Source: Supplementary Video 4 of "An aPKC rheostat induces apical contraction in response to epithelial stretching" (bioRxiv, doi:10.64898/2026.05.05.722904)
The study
The authors use Drosophila egg chambers, in which an epithelium of follicle cells surrounds the germline cyst, with its apical side facing the germline. They ask what the polarity kinase aPKC does in epithelial cells by lowering its activity with drugs. The aPKC-as4 allele is analogue-sensitive: it can be inhibited by 1NA-PP1, which has no detected effect on polarity protein localisation in wild-type egg chambers.

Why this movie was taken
It is the live version of an experiment on Rho kinase (Rok), which activates Myosin. A living egg chamber cultured ex vivo expresses endogenously tagged Neon-Rok (green). It contains clones of cells homozygous for aPKC-as4, marked by loss of nuclear RFP (red); follicle cells with red nuclei are the internal control. The drug, 1 µM 1NA-PP1 (a low dose meant to inhibit aPKC only partly), is added before imaging. Single panel, one frame per minute for 15 minutes; no clock is printed. Scale bar 10 µm.

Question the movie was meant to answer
Do Rok distribution and cell shape change after partial aPKC inhibition, and do cells without red nuclei differ from cells with them?

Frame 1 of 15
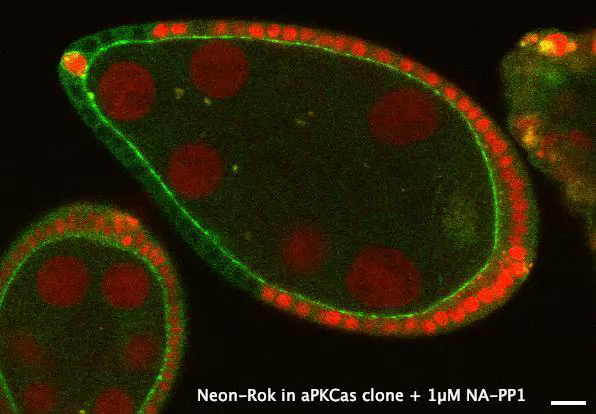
The follicle cells form a one-cell-thick epithelium around the germline, with their apical sides facing inward and their basal sides outward. Rok phosphorylates Myosin regulatory light chain and so promotes actomyosin contraction; where it sits helps determine where a cell pulls. aPKC acts at the same apical surface, and in some other epithelia it limits Rok at the cortex. Partial inhibition therefore tests whether aPKC restrains apical contractility: if it does, mutant cells could gain apical Rok and narrow their apices, or bend the sheet.

The clone occupies the narrow end, probably anterior, and one flank, where follicle cells lack nuclear RFP; an RFP-positive cell sits at the tip. RFP-positive neighbours along the rest of the sheet still carry drug-resistant aPKC. The large nurse cell nuclei also contain RFP, so the germline is not homozygous mutant and the drug should act mainly in the clone.

Rok is already concentrated in a nearly continuous apical line in both genotypes, so apical polarity of Rok is intact. The line looks somewhat stronger in parts of the clone, perhaps an early drug effect, since drug was added before imaging, or a regional difference. The mutant epithelium remains continuous, with a smooth apical surface and no obvious constriction.

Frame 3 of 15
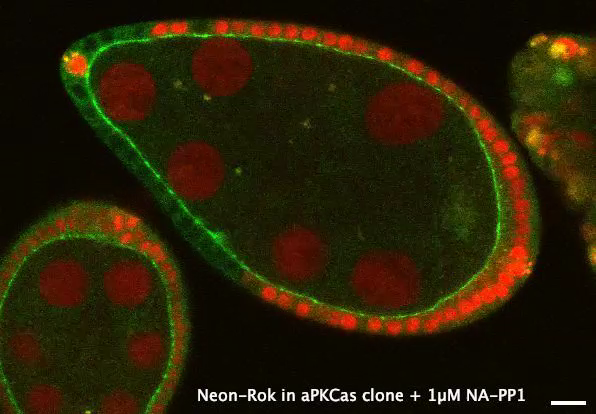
Rok is beginning to gather unevenly at the apical cortex of the aPKC-as4 follicle cells. On the mutant flank, toward the clone's posterior border, a faint irregularity in the Rok line grows over two minutes into a brighter, thicker patch that bulges slightly toward the germline. Control cells keep a thin, smooth apical line, so this is a first hint that aPKC activity restrains apical Rok. If so, the patch would mark a place where Myosin activation is starting to rise. Its growth over successive frames argues against flicker, but one site is weak evidence, and the optical plane is shifting: a bright spot near the anterior tip fades, and nuclear profiles change even among control cells, through drift or perhaps tissue rotation.

Apical constriction is not yet evident. The mutant cells remain in a continuous layer of roughly unchanged height, and Rok stays apical, so there is still no sign that polarity has been lost.

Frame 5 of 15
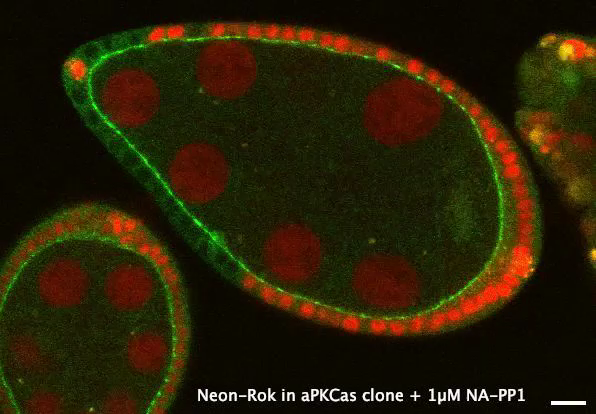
The mutant epithelium looks quiet, but its apical surface has begun to shorten. The apical line between the RFP-positive cells on either side of the clone falls from about 110 to 106 µm over these two minutes, while comparable stretches of control sheet do not shorten. No single mutant apex looks narrow, so a small contraction is probably shared across many cells. The optical plane is also drifting, so this alone is modest evidence; one more RFP-positive nucleus becoming clear at the posterior border probably reflects that drift.

Apical Rok does not rise consistently. Rok forms a thin line in both genotypes, stronger along the clone, while control cells show a beaded line in places. The patch near the clone's posterior border persists as a small bump toward the germline but does not brighten further at the apex or spread to neighbours, and fainter Rok signal now lies beneath it in the cell layer. That stall weakens my earlier suggestion of a progressive local rise; the patch could be a feature of that one cell. A slow start would be plausible: drug must enter the cells and existing aPKC-phosphorylated sites must be dephosphorylated before contractility changes.

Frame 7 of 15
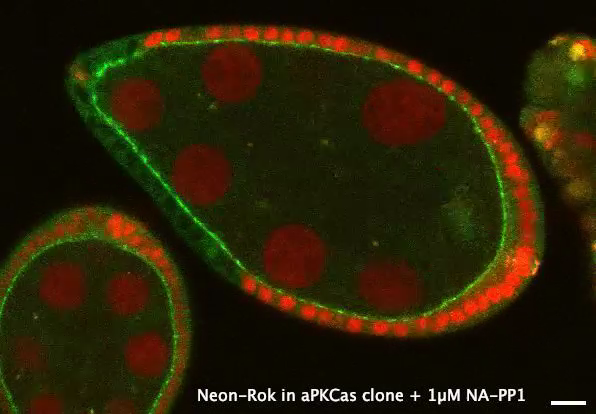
The aPKC-as4 epithelium is now visibly contracting, and the sheet deforms first at the anterior tip. Between the tip and the first control cells, the smooth apical Rok line becomes beaded within a minute, then condenses into a shorter, thicker, kinked band displaced toward the germline. The mutant cells beneath it grow taller, by about a micrometre, consistent with apical constriction. Rok is weaker where the band meets the control cells, so that stretch of surface may be under pull.

The response is not confined to the tip. RFP-positive cells at both borders keep moving toward the clone, and the mutant apical line between them shortens from about 106 to 102 µm. The mutant flank shares in this while staying straight. Its earlier apical bulge has gone, leaving a diffuse Rok patch within the cell layer, so that patch was probably not the start of this response.

Control cells keep a thin, even line and a flat layer, which favours loss of aPKC restraint on Rok and Myosin over a general drug effect. Rok remains mainly apical, so contractility seems to change before polarity is lost. The RFP-positive tip nucleus is leaving the optical plane, so tilt may exaggerate the thickening at the tip.

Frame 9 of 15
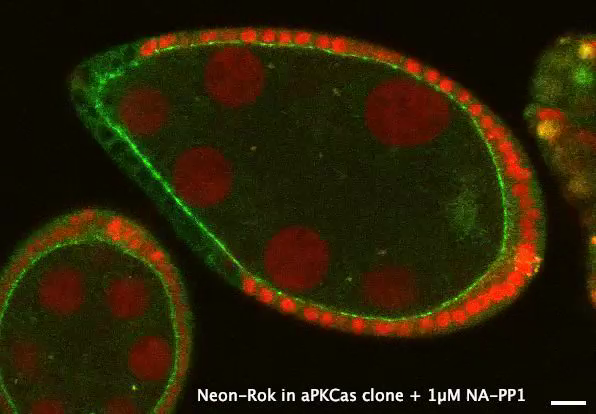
Contraction continues across the whole aPKC-as4 clone, with folding still concentrated at the anterior tip. The mutant apical line shortens by a further 4 to 5 µm as RFP-positive cells at both borders move toward the clone, probably dragged by their contracting neighbours. The mutant layer deepens along the flank as well as at the tip, to about 7.5 µm from about 6 at the start, as expected if narrowing apices force cells to lengthen; control cells beside the clone do not deepen.

At the tip, the kinked Rok band moves further toward the germline and broadens into a granular zone. The nearest nurse cell nucleus shifts about 2 µm away from the tip relative to its neighbours, so the thickening epithelium is probably pushing on the germline.

Rok itself is uneven within the clone. On the anterior flank the line strengthens and rounded, Rok-poor profiles, probably nuclei, become clear beneath it; on the posterior flank it stays thin, straight and little brighter, although those cells also deepen. Control cells keep a fine apical line. Rok remains mainly apical, and its broadening at the tip may be a folded apical surface cut obliquely rather than mislocalisation, since the RFP-positive tip nucleus has now left the optical plane.

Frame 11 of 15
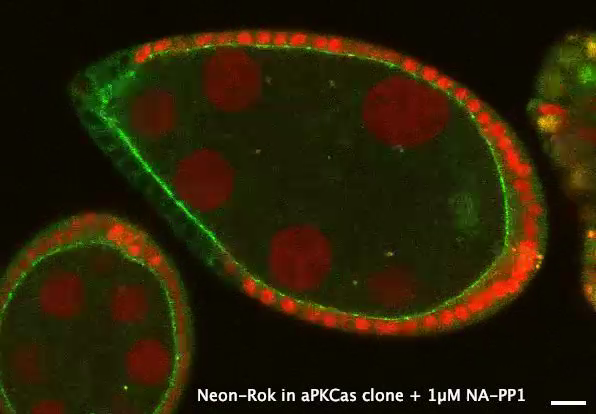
The contraction at the anterior tip is deepening, and the aPKC-as4 cells there now fold their apical surface instead of just thickening it. The kinked Rok band breaks into dense clumps separated by weaker stretches, and diffuse Rok signal spreads toward the germline. The apices may be crumpling and tilting, so that the section cuts some of them face-on; tearing of the apical network or Rok release into the cytoplasm would look similar in a single plane.

The nearest nurse cell nucleus moves further from the tip and looks narrower, consistent with the germline being squeezed, although drift could change its profile. The first RFP-positive cell at the tip border tilts further inward, probably pulled by its mutant neighbours, while control cells beyond it keep a fine, smooth Rok line.

The mutant flank keeps a bright, nearly straight apical line, yet it is contracting too: the RFP-positive cells at its posterior border come about 3 µm closer to the tip. It shortens along its length without buckling, so contraction and Rok enrichment alone do not predict where the sheet folds.

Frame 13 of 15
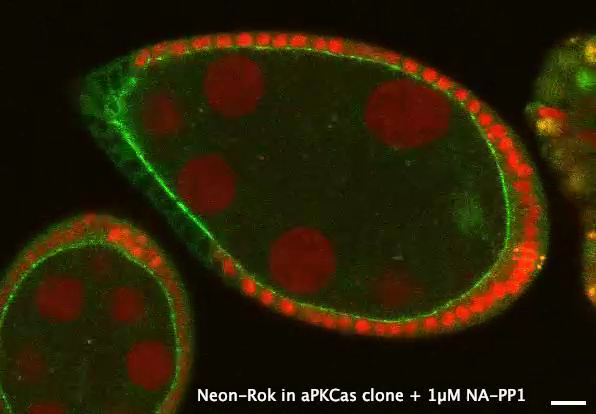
The aPKC-as4 cells keep drawing the sheet in from both sides. The mutant apical line between the flanking RFP-positive cells shortens from about 93 to 86 µm, against 111 µm at the start. The mutant flank continues to shorten while its bright line stays straight, and RFP-positive tissue at the posterior border becomes clearer and closer; one more RFP-positive nucleus emerging there suggests that a shifting optical plane adds to the effect. RFP-positive cells next to the clone are now spaced about a tenth wider along the sheet than at the start and look slightly flatter, as if stretched by their mutant neighbours, while keeping a thin Rok line.

At the tip, the clumped Rok band shifts further toward the germline and the outer, basal edge of the tip follows, so the mutant cap may be drawn in as a whole. The nearest nurse cell nucleus shifts away again and its profile shrinks, probably from pressure plus some drift.

The diffuse Rok haze ahead of the band fades and a ring-like outline appears within it. This fits a constricted apex cut face-on, and weakens the alternative that Rok is being released into the cytoplasm.

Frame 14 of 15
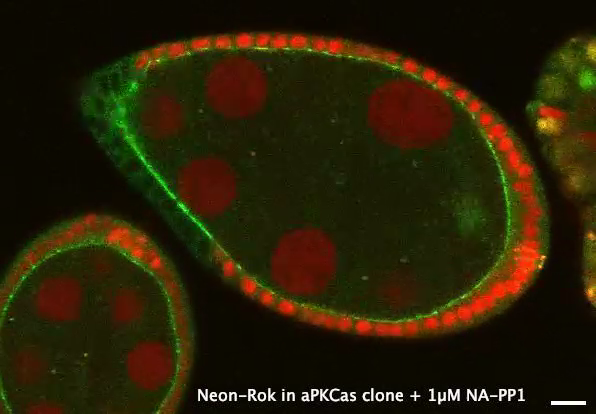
The mutant epithelium mainly holds its contracted shape over this minute, with only local rearrangement of Rok at the tip. The apical line between the flanking RFP-positive cells hardly changes, at about 85 µm. The ring-like outline collapses into a compact bright clump, and the anterior end of the flank's apical line becomes more ragged where it joins it. A small apex may be closing further or leaving the optical plane, so one minute cannot separate ongoing constriction from drift. The ring's brief appearance makes it weaker support for a face-on apex than I suggested.

The flank keeps a strong, straight Rok line whose posterior end stays put, so its shortening does not clearly continue. The nearest nurse cell nucleus has also stopped shrinking in profile, which does not by itself tell pressure from drift.

Rok remains weak between the tip clumps and the first control cells, which stay tilted inward. Beyond them, control cells keep their thin line and flat layer, so active contraction remains confined to aPKC-as4 cells, with passive displacement of their neighbours.

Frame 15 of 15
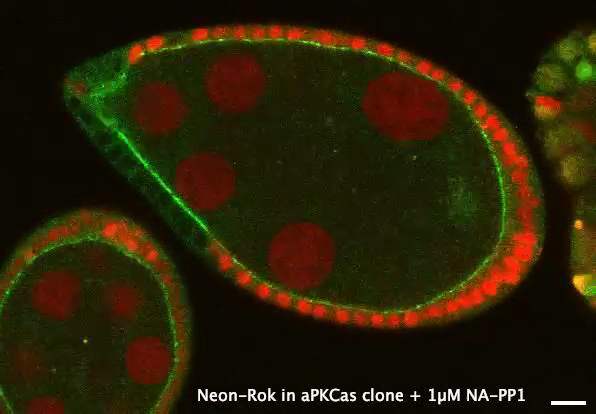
The aPKC-as4 cells end the movie still contracted. The optical plane now changes enough to test which earlier changes were real. The RFP-positive tip nucleus reappears, the outer edge of the tip lies further out relative to the nurse cells, and the nearest nurse cell nucleus regains the profile it had midway through the movie. The apparent drawing-in of the whole cap and the shrinkage of that nucleus were therefore largely drift. Its displacement was not: at this matching profile it still sits about 6 µm further from the tip, relative to its neighbours, than at 6 min, so the germline probably was pushed back.

The contraction also survives. The apical line between the flanking RFP-positive cells is about 91 µm, still nearly a fifth shorter than at the start, and the mutant flank remains about 8 µm deep against about 6 at first. At the tip Rok forms a broad, irregular mesh instead of a smooth line, and the first control cells remain bent toward it, consistent with a pull from the mutant side. The flank keeps a strong, straight Rok line, still apical.

Control cells out to the posterior pole keep a thin, continuous line and a flat layer. The difference between genotypes supports aPKC normally restraining apical Rok and contraction. Myosin activity was not imaged, so that step remains inferred.

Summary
In follicle cells, Rok sits at the apical cortex facing the germline, where it activates Myosin. When imaging starts (frame 1, 0 min), both genotypes have a smooth apical Rok line in a flat layer, slightly stronger in parts of the aPKC-as4 clone. Shortening of the mutant apical surface is already detectable by about 4 min (frame 5), before any obvious deformation: RFP-positive cells on both sides of the clone converge, from about 111 µm apart along the apical line at the start to 106. An early Rok patch on the mutant flank does not spread. By about 6 min (frame 7), mutant cells at the anterior tip gather Rok into a kinked, thicker band and the mutant layer deepens there and soon along the flank. From then on the clone shortens by roughly 2 µm per minute, reaching about 86 µm at 12 min, while the tip's apical surface folds into clumps and the straight flank line gains roughly a quarter in Rok. Control cells beside the clone are spread about a tenth wider and slightly flattened. At 14 min (frame 15) the tip is a Rok-rich mesh and the clone remains nearly a fifth shorter than at the start. Drift exaggerated some movements, including the shrinkage of the nearest nurse cell nucleus, but its displacement from the tip persists.

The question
The movie answers it largely, but not completely. After drug, aPKC-as4 cells enrich and reorganise apical Rok, shorten their apical surface and grow taller (about 6 to 8 µm), while RFP-positive cells in the same drug gain no Rok and are only displaced, bent or stretched near the clone. Frames 1 and 5 show the smooth start with the first slight shortening, frames 7 and 9 the clear onset, and frames 13 and 15 the late difference. Rok remains mainly apical, favouring increased contractility over gross loss of polarity. Narrowing of single apices is inferred from the shortening and deepening of the clone, because cell outlines are not resolved and the plane drifts. A known candidate link is Yurt: in follicle cells aPKC keeps Yurt off the apical membrane, and Yurt drives Myosin-dependent apical constriction (PMC8282337). The movie does not show Yurt, lacks pre-drug frames and an undrugged clone, covers one egg chamber, and shows neither Myosin activity nor the degree of aPKC inhibition.

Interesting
The mutant tip folds while the mutant flank shortens but stays straight, so both contract and only one buckles. Curvature, germline resistance or regional cell identity may decide whether tension bends the sheet. I am fairly sure of the difference, unsure of the cause. Clones in other positions, imaged in 3D with laser cuts to compare tension, would test this.

RFP-positive cells at both clone borders move toward the clone and spread apart without gaining Rok. They are probably pulled and stretched passively through their junctions. I am fairly confident of the convergence, because it comes from both sides at once, but drift adds to it at the posterior border, where further RFP-positive nuclei come into view. Cutting the border should let the control cells recoil; blocking Rok or Myosin should prevent the movement.

Rok at the tip changes from a line to clumps and a mesh, with weaker signal toward the control border. This could be a contractile medial-apical network, a crumpled surface cut obliquely, or partial rupture. Confidence in any one is low. Face-on imaging with membrane, junction and Myosin markers would distinguish them.

